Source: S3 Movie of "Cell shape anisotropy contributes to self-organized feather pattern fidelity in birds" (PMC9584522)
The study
The authors compare how feather primordia (local condensations of skin cells that are the precursors of feather follicles) become arranged in the embryonic skin of several bird species, and test the role of dermal cell shape and movement using drugs, stretching and live imaging of skin explants.

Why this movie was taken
It is the drug-treated counterpart of an untreated control movie. Dorsal skin from a membrane-GFP Japanese quail embryo was dissected at stage HH29, before primordia are visible, placed dermal side down on a filter and cultured with a low dose of Latrunculin A (0.0625 µM), a drug that inhibits actin polymerization. The view is of the dermis in the first competent segment, the strip of skin able to form the first row of primordia; its antero-posterior axis probably runs vertically. Single panel, greyscale: brightness is membrane GFP, which outlines cells. Spinning-disk confocal, 25× objective, one image every 5 min for about 8 h. No clock or scale bar is visible in the frames checked.

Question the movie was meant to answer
When actin is perturbed, how do the dermal cells behave over time, and do primordia form, and if so where and how?

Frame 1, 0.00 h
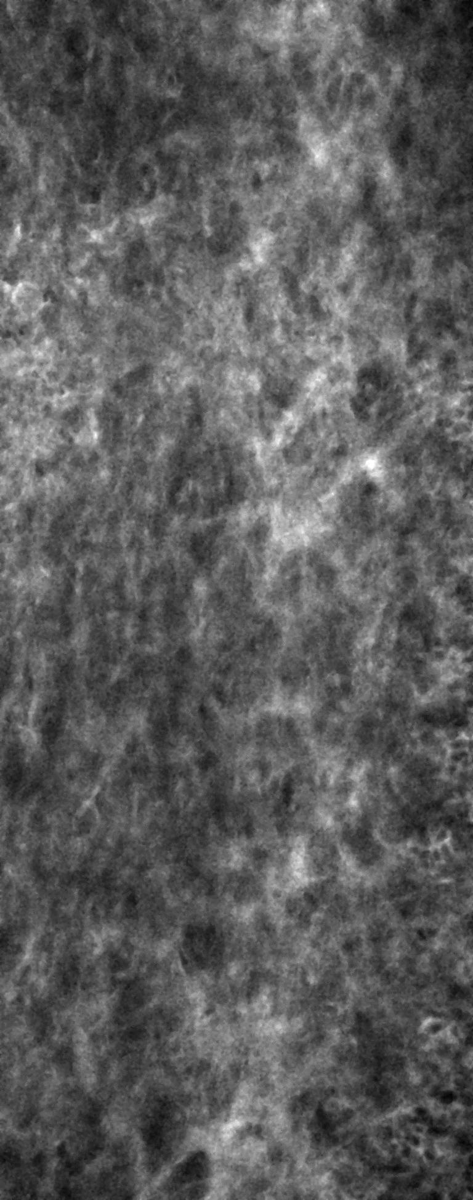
The dermis of this quail back skin is still an unpatterned mesenchyme: a sheet of loosely connected, migratory fibroblast-like cells in extracellular matrix, beneath an epidermis with which it exchanges signals. In other work on bird skin, the competent segment becomes a row of feather primordia when FGF, Wnt/β-catenin and EDA signalling, opposed by inhibitors such as BMPs, combines with dermal cell movement and aggregation (PMC6383868). Latrunculin A inhibits actin polymerisation. In chicken skin, about six times this dose abolishes patterning (PMC6383868). At this low dose it should weaken protrusion, cell shape and traction rather than abolish them, so the movie tests how far patterning depends on these mechanics.

At the start, membrane GFP outlines a dense, continuous meshwork with no row of compact, rounded condensations, as expected at HH29. A somewhat membrane-richer tract already runs along the segment, and many fine membranes lie roughly along its probable antero-posterior axis, suggesting that cells are already elongated and partly aligned. Neither body axis is marked, so anterior, posterior and lateral (toward the honeycomb edge) are working labels here. The brighter oblique bands in the tract are irregular and have no regular spacing; they could be denser cells, overlapping membranes or tissue relief, so I would not call them primordia. Crisp honeycomb outlines along parts of both edges probably mark rounder cells, or another tissue depth, possibly epidermis. Any drug effect on movement cannot be judged from one frame.

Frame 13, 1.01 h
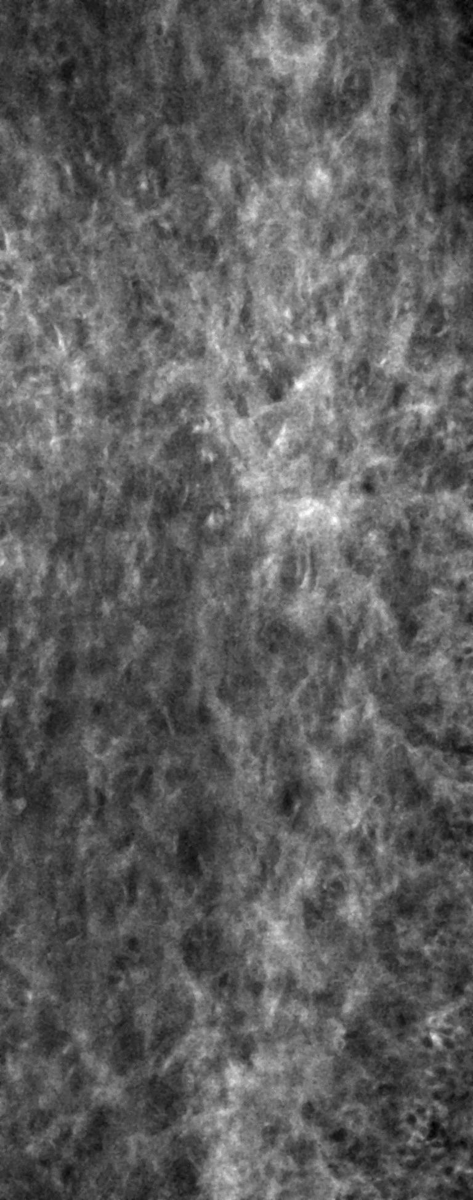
The dermal mesenchyme keeps remodelling under Latrunculin A without forming a row of condensations, but one site in the tract already persists. Where the oblique bands meet posteriorly, a membrane-rich patch stays within about half its own width of its starting place through 1 h while the strands around it change, so it could be a lasting gathering of cells or a fold. The bands just anterior to it converge into a second knot over about half an hour, which loosens into a diffuse mesh with differently placed strands by 1 h. That short lifetime supports the earlier view that the bands themselves were not primordia. A membrane-poor pocket beside them gradually fills with fine outlines, probably as neighbouring cells or their processes move in, although a small shift in tissue depth could look similar.

The cells therefore probably retain enough actin turnover to change shape and contacts, as expected from a partial dose. Whether they move more slowly than normal needs the control movie. Many membranes still run along the segment, so cell alignment has not been visibly lost. The broad, uneven membrane-rich tract is still not divided into regularly spaced clusters.

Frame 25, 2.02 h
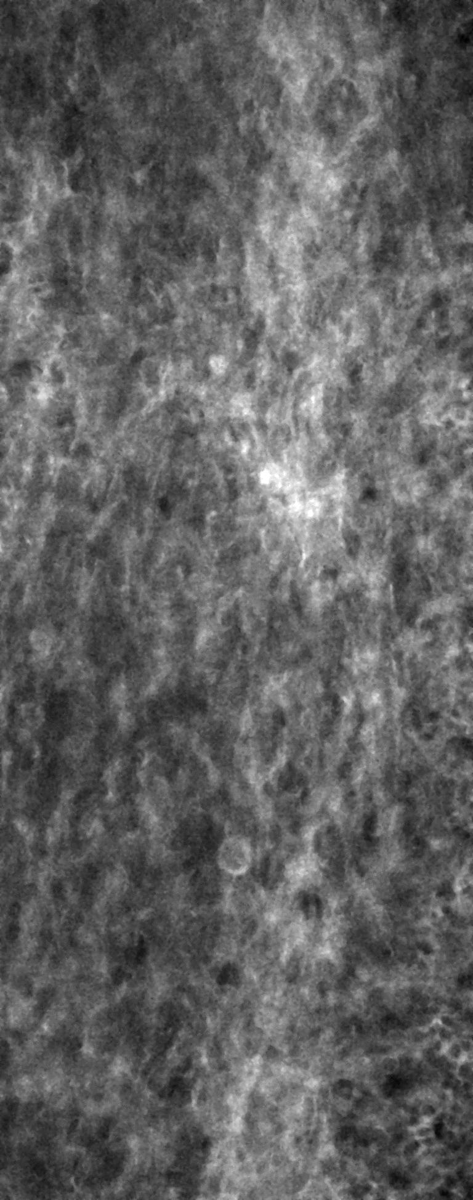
The dermal cells are probably beginning to gather locally, but have not formed an organised row of primordia. The persistent membrane-rich patch in the tract becomes more compact by about 1.5 h and stays in nearly the same place to 2 h, while its internal strands keep rearranging and its outline remains ragged. Oblique strands meet at it mid-interval, consistent with cells being drawn together by traction that the low drug dose has not abolished. The site could be an early condensation, but a fold or thicker dermis could also concentrate the membrane signal.

The anterior-posterior tract also becomes a somewhat narrower, more continuous stripe, without evenly spaced clusters along it. Honeycomb outlines become visible farther along the lateral edge, perhaps because the skin is tilting or settling and exposing another layer. One isolated round cell outline at 2 h could be a cell rounding for mitosis or a detached cell; no division is seen.

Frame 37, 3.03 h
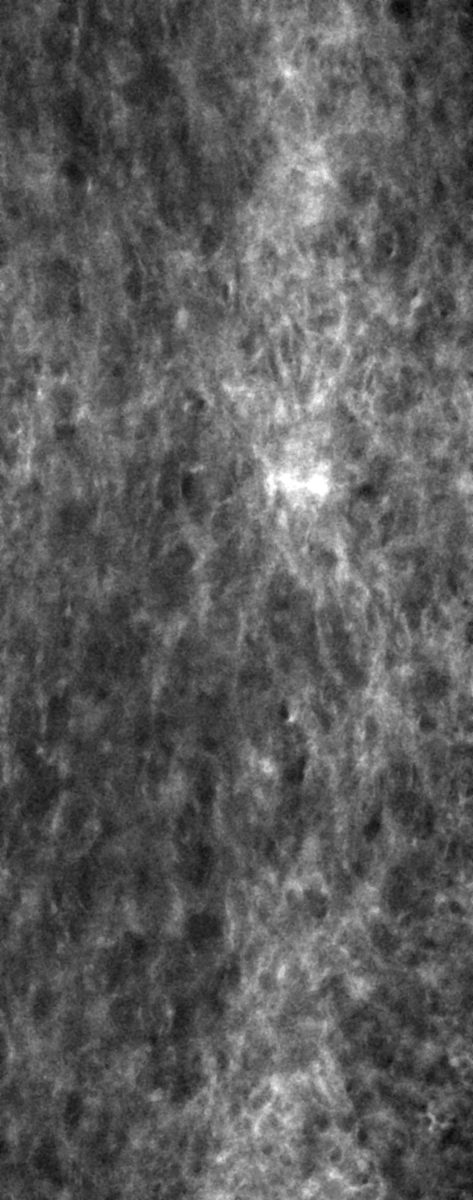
The dermal cells are probably concentrating into one persistent focus, which they appear to be pulling on, while the rest of the segment stays unpatterned. The patch loosens slightly around 2.3–2.4 h, then tightens by 2.7 h into a compact, membrane-dense knot that stays in nearly the same place to 3 h. Elongated membranes fan out from it along the segment in both directions, clearest by 3 h. This aster-like alignment is what contractile cells make when they pull on neighbours and matrix, so some actomyosin traction probably survives the low dose. The alignment favours real gathering over simple overlap, but a local pucker or fold could produce it too, and I cannot follow individual cells inward.

A smaller membrane-rich patch posterior and lateral to the knot appears around 2.4 h and fades by 3 h, so clustering there does not stabilise. The tract remains uneven, without a regular series of primordia. The round cell is lost from view after about 2.2 h, its fate unresolved.

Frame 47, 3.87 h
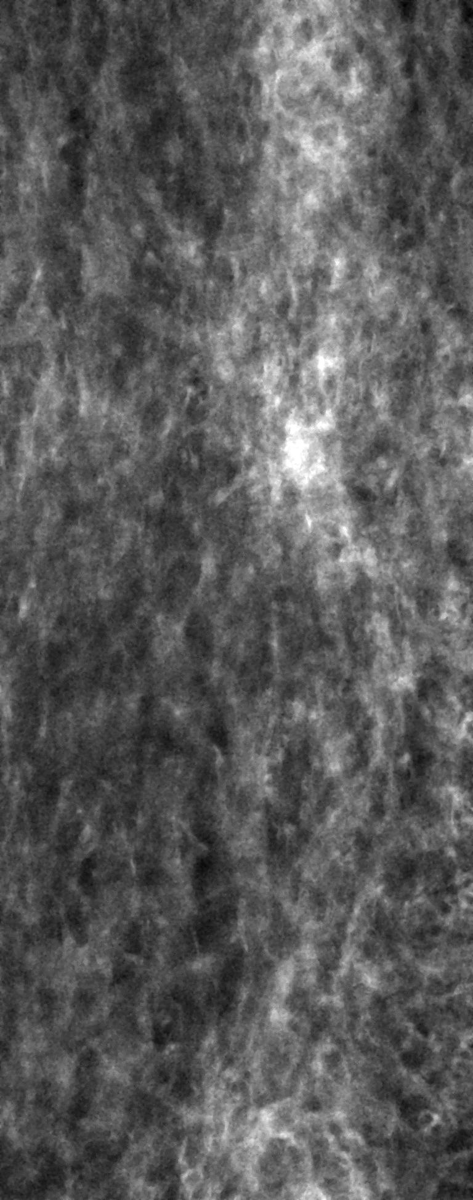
The dermal cells loosen and rebuild the central focus as it shifts anteriorly, and the tract behind it begins to thin. The knot slackens partly from 3.28 to 3.45 h, losing about a fifth of its membrane signal above the surroundings as it spreads into a broad transverse bar with strands fanning from it. It then becomes denser and more compact from 3.6 to 3.87 h, its long axis turned more along the segment. This second, partial loosening could be contraction that yields and recovers, as might be expected where weakened actin holds an aggregate poorly, but small shifts in focal depth could add to it. By 3.87 h the knot lies about half its width farther anterior, a larger shift than in the flanking dermis, so it is probably being drawn or carried along the tract. From 3.45 h a slender process projects from its flank, probably an elongated cell, so long protrusions seem to survive the drug.

The tract brightens at its anterior end, where rounded outlines appear, while the stretch just ahead of the membrane-rich posterior end loses membrane signal from about 3.2 h. Cells may be redistributing along the tract, but neither end has a compact condensation. The fan around the knot is less distinct by 3.87 h, so sustained inward pulling remains unproven.

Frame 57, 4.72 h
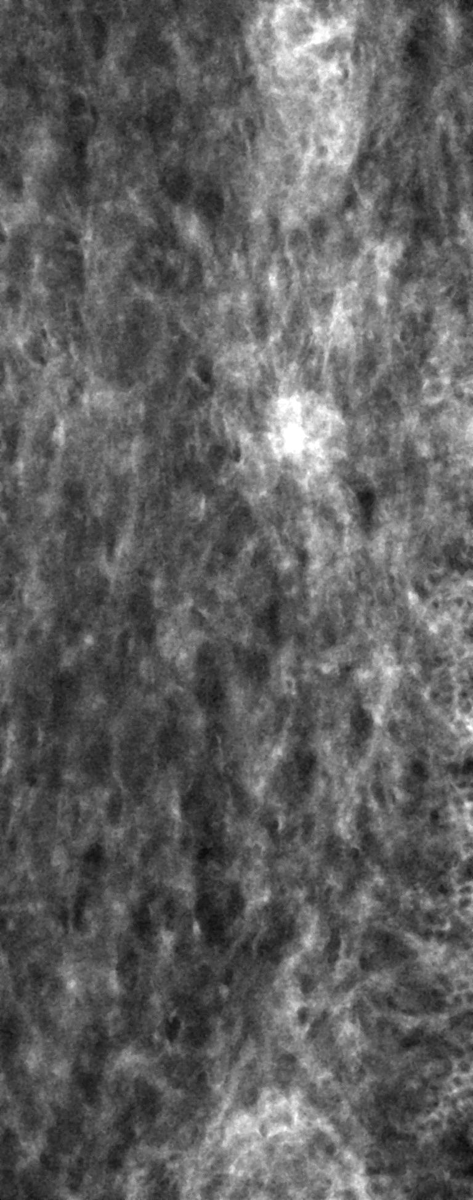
The dermal cells now seem to be consolidating into separate aggregates as the once continuous tract breaks up, the strongest sign yet that primordia can begin to form under this Latrunculin dose. The central knot does not slacken this time: it broadens along the segment to about 4.3 h, then rounds into a compact, membrane-dense cluster that persists to 4.72 h, so the focus may be maturing. Strands still reach its anterior side. The membrane-poor slit at its posterior flank is a pocket that lay beside the focus from early on and has hardly moved; the knot has shifted anteriorly past it, so it need not mark cells pulled apart.

The anterior tract gains a sharper lateral border and a tapered posterior end, while the posterior end becomes a dome with curved membranes along its rim, as if cells were wrapping around an aggregate. Both are cut off by the field, so their full shape is unknown. The stretch of tract ahead of the dome has lost most of its extra membrane signal since 3 h, probably as cells leave it for the aggregates, though a depth change could contribute. The three domains differ in size, and the posterior gap is about three times the anterior one. Weakened actin may make spacing irregular, but only the control can show that. More lateral honeycomb outlines suggest continued tilting, which could contribute to these contrasts.

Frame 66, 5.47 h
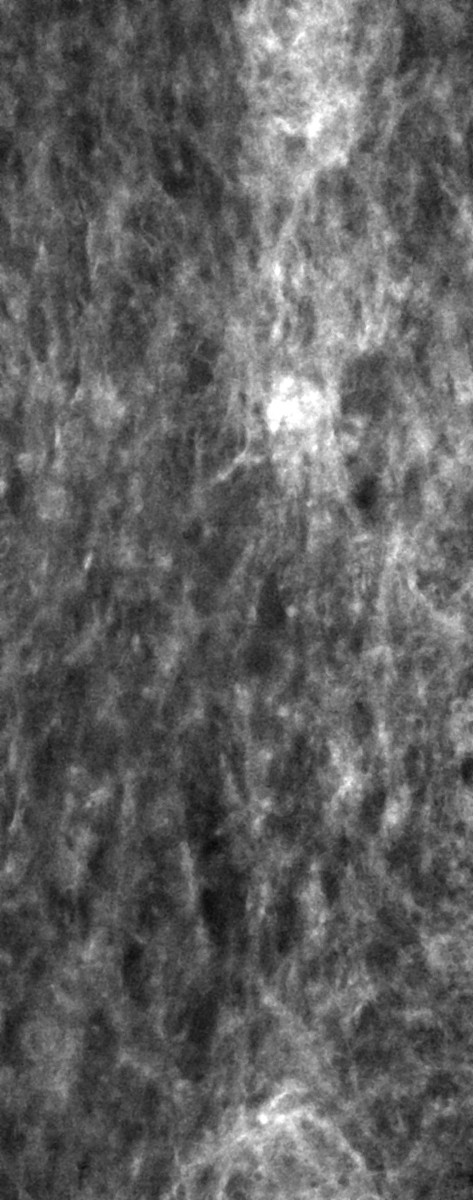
The dermal cells hold the central aggregate together, and it becomes mechanically better defined as it continues to shift anteriorly. Through this interval the knot changes outline, frays slightly around 5.05–5.22 h, then rounds up again without dispersing, so it looks increasingly like a small primordium. It advances by roughly a third of its width, several times farther than the flanking dermis, so the whole cluster is being drawn or is migrating toward the anterior tissue. Membrane-poor areas widen beside it from 5.22 h, mainly on its lateral flank, as expected if cells leave the surroundings for the aggregate, though I cannot follow them individually.

Elongated membranes increasingly bridge the knot and the anterior aggregate, whose posterior end narrows into these strands by 5.47 h. Traction from both aggregates could align the cells and matrix between them; alternatively, the cells there may be separating incompletely. A branched process at the knot's flank at 5.39–5.47 h again suggests that long protrusions survive.

The posterior dome gains sharper arcs around its rim, consistent with cells wrapping it. The stretch ahead of it is now hardly richer in membrane than the flanking dermis, and no new aggregate forms in the gap. The lateral honeycomb fades, so the tilting I inferred was not steadily progressive.

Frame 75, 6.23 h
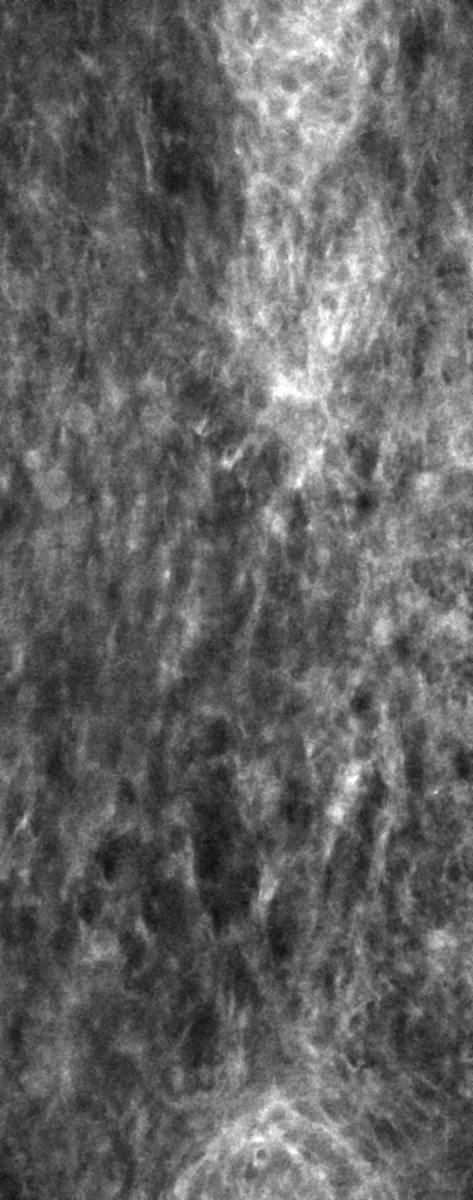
The central aggregate loses its compact shape and becomes the posterior tip of the anterior tissue, while the larger domains at either end keep their cohesion. The knot is still round at 5.56 h. It frays by 5.73 h, becomes a star of strands by 5.89 h, and is a small ragged bar by 6.23 h. Its brightest point is then only about a tenth dimmer and lies about a third of a knot width farther anterior, so the focus is not simply lost. The membrane-poor pocket on its lateral flank fills in over the same period. Cells may have spread back outward as traction weakened, or been taken into the tissue ahead; a change in tissue depth could also contribute. My view that it was becoming a small separate primordium was therefore premature.

The dermis between this focus and the anterior aggregate becomes membrane-rich, with long membranes running along the segment, and broadens behind a narrower waist, so it joins the two without erasing their boundary. I cannot trace which cells join. Rounded, honeycomb-like outlines fill the anterior aggregate, and nested arcs now enclose rounded outlines in the posterior dome, consistent with packed cells wrapped by elongated ones. The long gap between still has no stable condensation.

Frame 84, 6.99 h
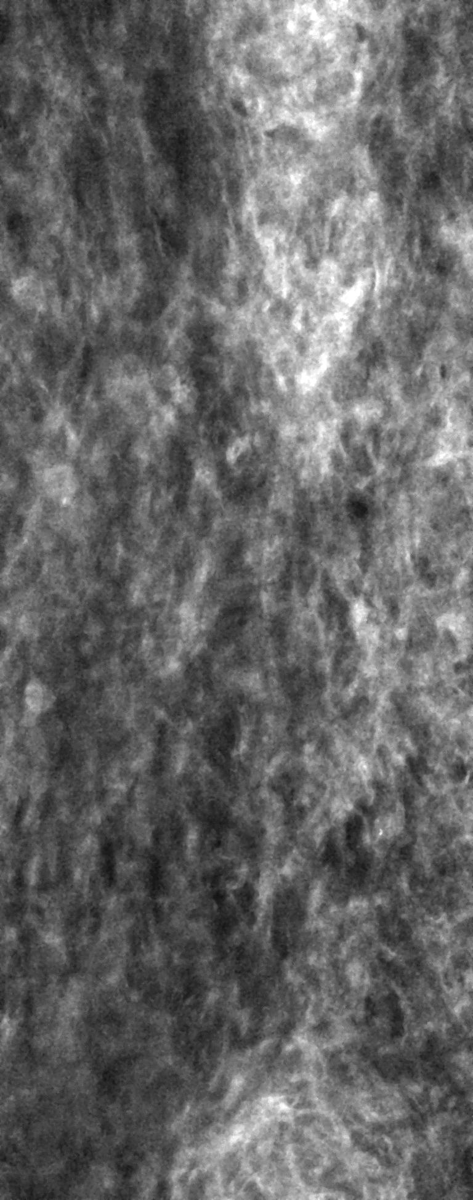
The anterior dermis is resolving more clearly into two neighbouring aggregates. By 6.48–6.74 h the anterior aggregate rounds up, with curved membranes closing its posterior side and the waist still behind it. Beyond this waist, the membrane-rich dermis forms a second, wedge-shaped domain. Long membranes on both flanks converge in a V at its posterior tip, where the remnant of the old knot lay. Cells from that focus have probably been incorporated here, though I cannot trace them.

The V suggests tension or cell alignment at the aggregate's edge, so collective organisation probably survives partial actin inhibition. The strands trailing from the tip sharpen around 6.57 h but are diffuse by 6.99 h, so they do not found another aggregate.

The posterior dome keeps its wrapped rim. In the long gap ahead of it, an oblique membrane-rich streak breaks up by 6.91 h. The two anterior domains nearly touch while this gap stays empty, so spacing is strikingly uneven; whether the drug causes this still needs the control.

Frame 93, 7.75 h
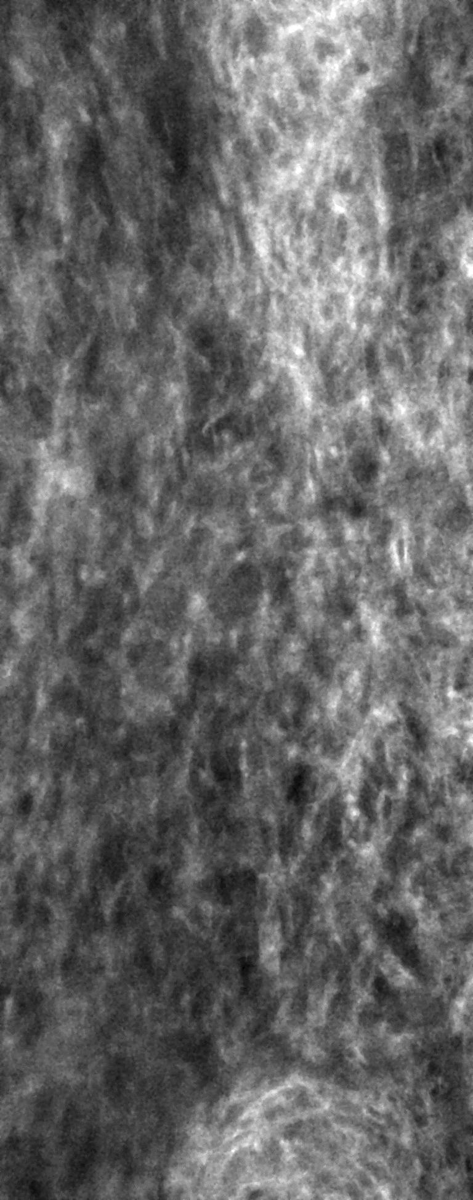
The posterior aggregate is maturing most clearly, while the two anterior aggregates stay incompletely separated. Around the posterior dome, loose arcs become a thicker, tighter series of concentric, elongated membranes by 7.41 h, and its edge against the sparser surrounding dermis is sharp by 7.75 h. Cells are probably aligning around a compacting core, so low-dose Latrunculin does not prevent a primordium-like condensation here, although the field cuts it off.

The second anterior domain loses its wedge shape and rounds into a whorl by about 7.49 h, with a waist still ahead of it. By 7.75 h the membrane signal evens out across that waist, and small rounded outlines run continuously through both domains, yet their joint outline still narrows there by about a quarter. The two domains could be fusing, or separating incompletely; a depth shift could also blur the boundary.

In the long gap, membrane-rich patches and oblique streaks still change within minutes, and none condenses. Aggregation thus persists, but its spacing remains irregular.

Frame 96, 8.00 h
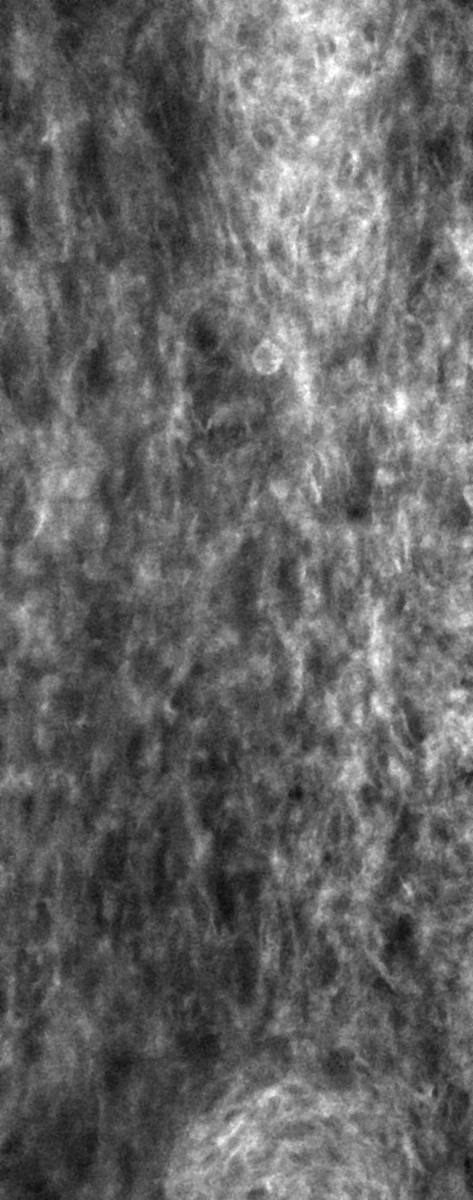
The condensations at either end hold their organisation as the recording closes, while the dermis between them still fails to gather. In the posterior aggregate, elongated membranes stay wrapped around the core with a sharp edge, so this primordium-like state is sustained. In the anterior tissue, membranes again curve around the second domain and close its posterior end by 8.00 h, but only a shallow waist, about a quarter narrower than the tissue on either side, separates it from the domain ahead. Whether these are two joined aggregates or one elongated mass remains unresolved.

A rounded cell appears beside that posterior end at 7.83 h and is a distinct ring by 8.00 h. It could be rounding for mitosis, detaching or dying; no division is seen.

In the long gap, an oblique strand at 7.83 h gives way to short strands along the segment by 8.00 h, so cells or their contacts still rearrange without condensing. Low-dose Latrunculin thus permits aggregation here, but with uneven shape and spacing; attributing that to weakened actin requires the untreated control.

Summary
Feather primordia form when epidermal–dermal signals and dermal cell movement gather mesenchymal cells into condensations. Here, low-dose Latrunculin A should weaken actin, but the dermis keeps remodelling and still aggregates. At 0 h it is a meshwork with a slightly membrane-richer tract and many membranes running along the segment. A patch in this tract persists from the start and compacts from about 1.5 h into a central focus. It partly loosens and retightens at 2.3–2.7 and 3.3–3.6 h, and is compact from about 4.3 to 5.6 h. From about 3 h it also travels anteriorly, more than a knot width by 6.2 h and farther than the flanking dermis. It then frays and becomes the posterior tip of the anterior tissue, so it never becomes a separate primordium.

Meanwhile the tract breaks up: the stretch ahead of the posterior aggregate fades from about 3.2 h and by 5.5 h is hardly richer in membrane than the flank. Larger aggregates emerge at both ends (taking the top of the view as anterior), clear by 4.72 h. The posterior one becomes a sharp-edged dome wrapped by curved, elongated membranes by 7.4–8.0 h. The anterior tissue shows two domains at 6.99 h, joined across a shallow waist that persists to 8.00 h. The long gap keeps rearranging without condensing.

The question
Primordium-like aggregates do form. Dermal cells keep changing shape and contacts, retain lengthwise alignment, and condense at both ends of one tract (4.72–8.00 h). The untreated counterpart also forms two compact aggregates at opposite ends of its view over 8 h, with uncondensed dermis between, so a long empty gap is not in itself abnormal. It shows no travelling central focus and no elongated, two-domain mass, which are the differences here. In chicken skin, about six times this dose abolishes patterning (PMC6383868), so aggregation here fits a partial block. The membrane pattern of flanking dermis changes from frame to frame about as fast as in the control, so gross slowing is not evident, but individual cells were not followed. With one movie of each kind, the field cutting off aggregates, possible depth shifts and no molecular marker, the differences cannot be firmly assigned to the drug.

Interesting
1. The central focus moves anteriorly as a unit, then joins the anterior domain. Nearby aggregates or the shortening tract may pull it, or its cells may migrate collectively; the movement is clear, its cause a guess. Photoconverted cells tracked in 3D, with laser cuts between focus and anterior aggregate, could separate these.

2. Elongated membranes wrap the posterior core while rounder outlines fill the aggregates; around the young posterior primordium in the control they tend instead to radiate. This could be a tensile rim, or cells passively deformed by growth or lying at another depth. The arrangement is clear, its mechanics unknown. Laser cuts at the rim, phospho-myosin staining and 3D segmentation would test it.

3. The tract thins between the ends while the anterior tissue moves anteriorly and dermis just ahead of the posterior dome shifts slightly posteriorly. Cells may be leaving the gap for both aggregates, or the tissue may stretch between them. I am unsure, since depth shifts could dim it. Nuclear tracking in z-stacks across doses would help.

